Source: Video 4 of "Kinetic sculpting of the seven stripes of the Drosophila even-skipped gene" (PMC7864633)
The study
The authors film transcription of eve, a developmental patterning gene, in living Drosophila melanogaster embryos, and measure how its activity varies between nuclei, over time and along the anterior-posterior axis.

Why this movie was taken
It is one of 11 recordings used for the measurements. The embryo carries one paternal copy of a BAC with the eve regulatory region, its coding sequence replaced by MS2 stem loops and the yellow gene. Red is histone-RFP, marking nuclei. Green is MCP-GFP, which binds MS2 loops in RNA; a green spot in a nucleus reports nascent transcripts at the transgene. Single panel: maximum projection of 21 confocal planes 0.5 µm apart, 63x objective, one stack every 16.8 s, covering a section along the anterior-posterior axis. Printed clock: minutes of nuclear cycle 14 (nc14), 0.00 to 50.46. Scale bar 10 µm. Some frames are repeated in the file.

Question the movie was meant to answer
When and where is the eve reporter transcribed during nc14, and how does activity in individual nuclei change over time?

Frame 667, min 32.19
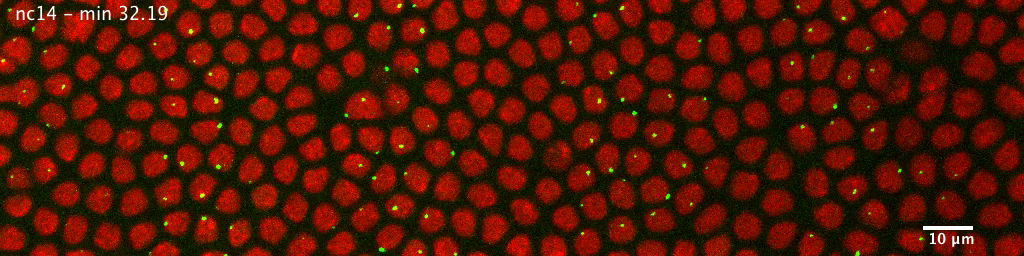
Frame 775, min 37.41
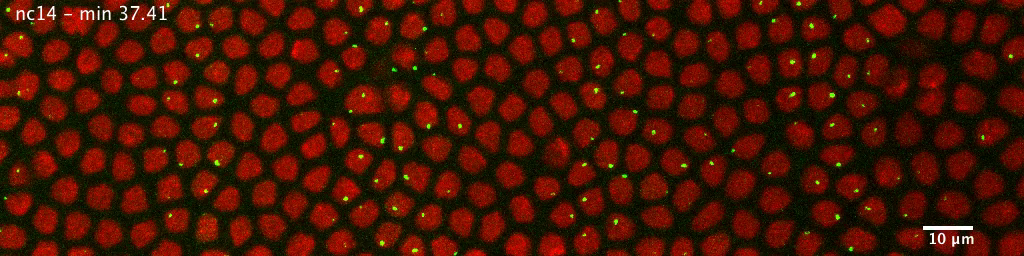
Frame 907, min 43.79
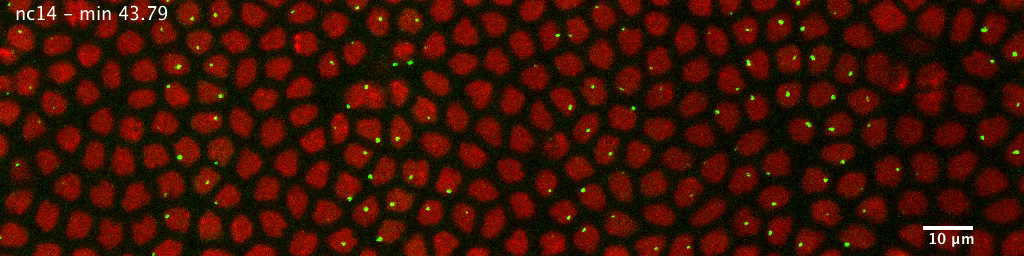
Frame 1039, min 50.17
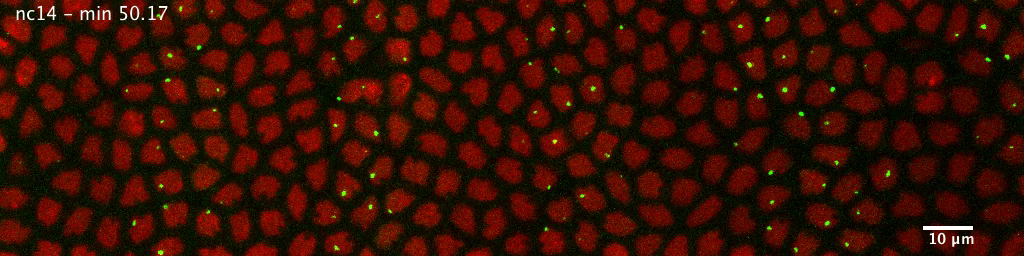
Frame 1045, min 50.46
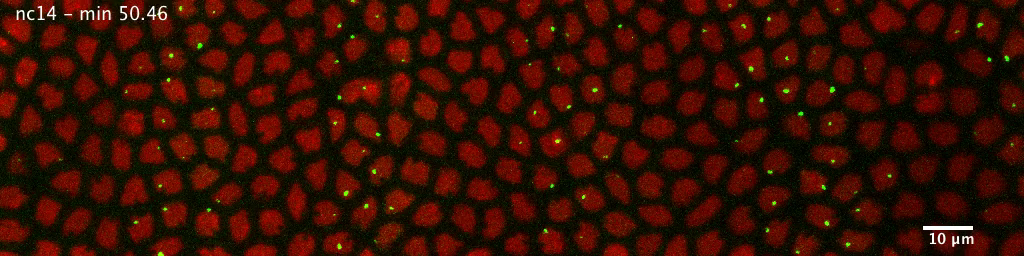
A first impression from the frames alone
Diffuse nuclear MCP-GFP forms a trailing memory of each stripe. Seen: late in the movie, groups of nuclei have a raised diffuse MCP-GFP haze, and in several bands these groups lie beside the current spots rather than under them. Nuclei with haze but no spot are clear around frames 985-1045. Inference: released MS2 RNA, or MCP-GFP retained with it, stays in the nucleus after initiation stops, so the lag between haze and spots reports both past stripe position and RNA retention or decay. If so, one fluorophore gives both instantaneous and time-integrated output in each nucleus. Bleed-through or a depth effect should not produce bands offset from the histone-RFP pattern.

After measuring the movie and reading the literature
Nuclear green haze tracks past transcription
In five fly embryos reporting even-skipped transcription, nuclei that have been transcribing slowly gain a diffuse green glow that follows their output over the previous 10-30 minutes better than their current activity, so late in the movies the glow lags about one nucleus behind the moving stripes; what carries the glow was not tested.

First, what could not be tested: there is no embryo without MS2 loops, no RNA stain and no raw stack, so what carries the signal is inferred.

In these embryos MCP-GFP binds MS2 loops in nascent RNA, giving one green spot per transcribing nucleus. The unbound protein is more abundant in cytoplasm, so nuclei look dark. From about 30 minutes of nc14 some nuclei in the stripes stop looking dark and outshine the cytoplasm.

I tracked about 220 nuclei, masked the spots and measured the rest. The glow forms bands while histone-RFP stays flat, and it stops at the nuclear edge. So it is neither bleed-through nor cytoplasmic RNA projected over nuclei. Late in the movie its bands lie 24 px (about one nucleus) to the right of the current spots; four of four other embryos show 20-28 px. One correction: most glowing nuclei still have a spot. Of nuclei that had switched off, 6 of 22 glow here and 71 of 121 across five embryos; never-active nuclei, 6 of 284.

The glow follows the past. At 48 min the present spot explains 9-32% of its variance, and weighted spot history 57-83%. A window of past output beats an equal window of future output in 15 of 15 tests, so this is not just averaging. Swapping histories among nuclei at the same axial position lowers the fit in five of five embryos at 48 min. Only 4 of 52 newly active nuclei glow, which rules out spot glare. After switch-on, filling takes about six minutes to show; after switch-off the glow falls with a time constant near 10 min (7-16).

Some results fit less well. In this movie at 32 min history does no better than the best shuffle. A small dip after switch-on is unexplained, decay does not reach baseline by 14 min, and the two time constants differ. Bleaching, export, RNA decay and limited MCP are mixed in them.

The simplest reading is that released MS2-yellow RNA stays in the nucleus for minutes and holds MCP-GFP there. The lag then follows from the paper's own result that nuclei are recruited on the anterior flank and fall silent on the posterior one. None of the passages and figures I looked at shows the glow.

Nine searches found no paper using this signal; an opened tools paper treats free MCP as background. Specialists may know it informally. The claim covers five embryos of this reporter, not native eve. Reporter smFISH in filmed nuclei and loop-free embryos would decide.

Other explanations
1. Histone-RFP bleed-through: RFP flat across stripes and a covariate. <1%.
2. Glare from the current spot: only 4 of 52 nuclei on now but recently silent are hazed; current spot hardly predicts haze at fixed AP position. <3%.
3. Position effect (depth, shape, cellularization): AP-bin shuffle and same-position correlations oppose it in 5 of 5 embryos at 48 min; not excluded in the main movie at 32 min. About 4% as main cause.
4. Cytoplasmic RNA projected onto nuclei: haze drops at the nuclear edge in the four embryos profiled. About 3%.
5. A carrier other than full-length released RNA: loop-bearing decay fragments, MCP aggregates on RNA, or spots below detection. Not separable here. About 15-20%; still a transcription memory, but the lifetime would then belong to the loops or protein, not the mRNA.

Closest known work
Nearest opened: PMC7864633 (source; passages and figures): same embryos, reports the flank-to-flank exchange of active nuclei that produces the lag; uses only spots. Left as new: the nuclear haze, its dependence on past output, and its 10-30 min time scale.
PMC6706658 (opened, passages): maximum nuclear pixel as spot proxy, baseline from inactive nuclei; its 'accumulated' signal comes from spots. No haze memory in the passages.
PMC11701513 (opened, passages): treats free MCP-GFP and aggregates as background; says 128 loops let single cytoplasmic mRNAs be seen.
PMC7982776 (opened; hits only in references).
PMC9207383 (abstract only): NLS-less MCP-GFP reveals MS2-tagged influenza RNA; general principle that RNA localises MCP.
PMC7665215 (abstract only): mNeonGreen protein reporter used to reconstruct enhancer activity, compared with MS2; a separate integrating protein.
Bothma 2014 and Lammers 2020, cited in the source, were not opened.

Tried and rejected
Bleed-through (RFP profile), spot glare (current-spot regression and newly active nuclei), AP position (within-bin shuffle), cytoplasmic overlay (edge profile), mask bias (dummy mask), simple averaging of noisy spots (past versus future windows), repeated frames (deduplicated). The first averaged-image script failed on a missing frame name and was rerun. None of the movies listed is described as MS2-free; never-active nuclei in the same embryos served as negatives.

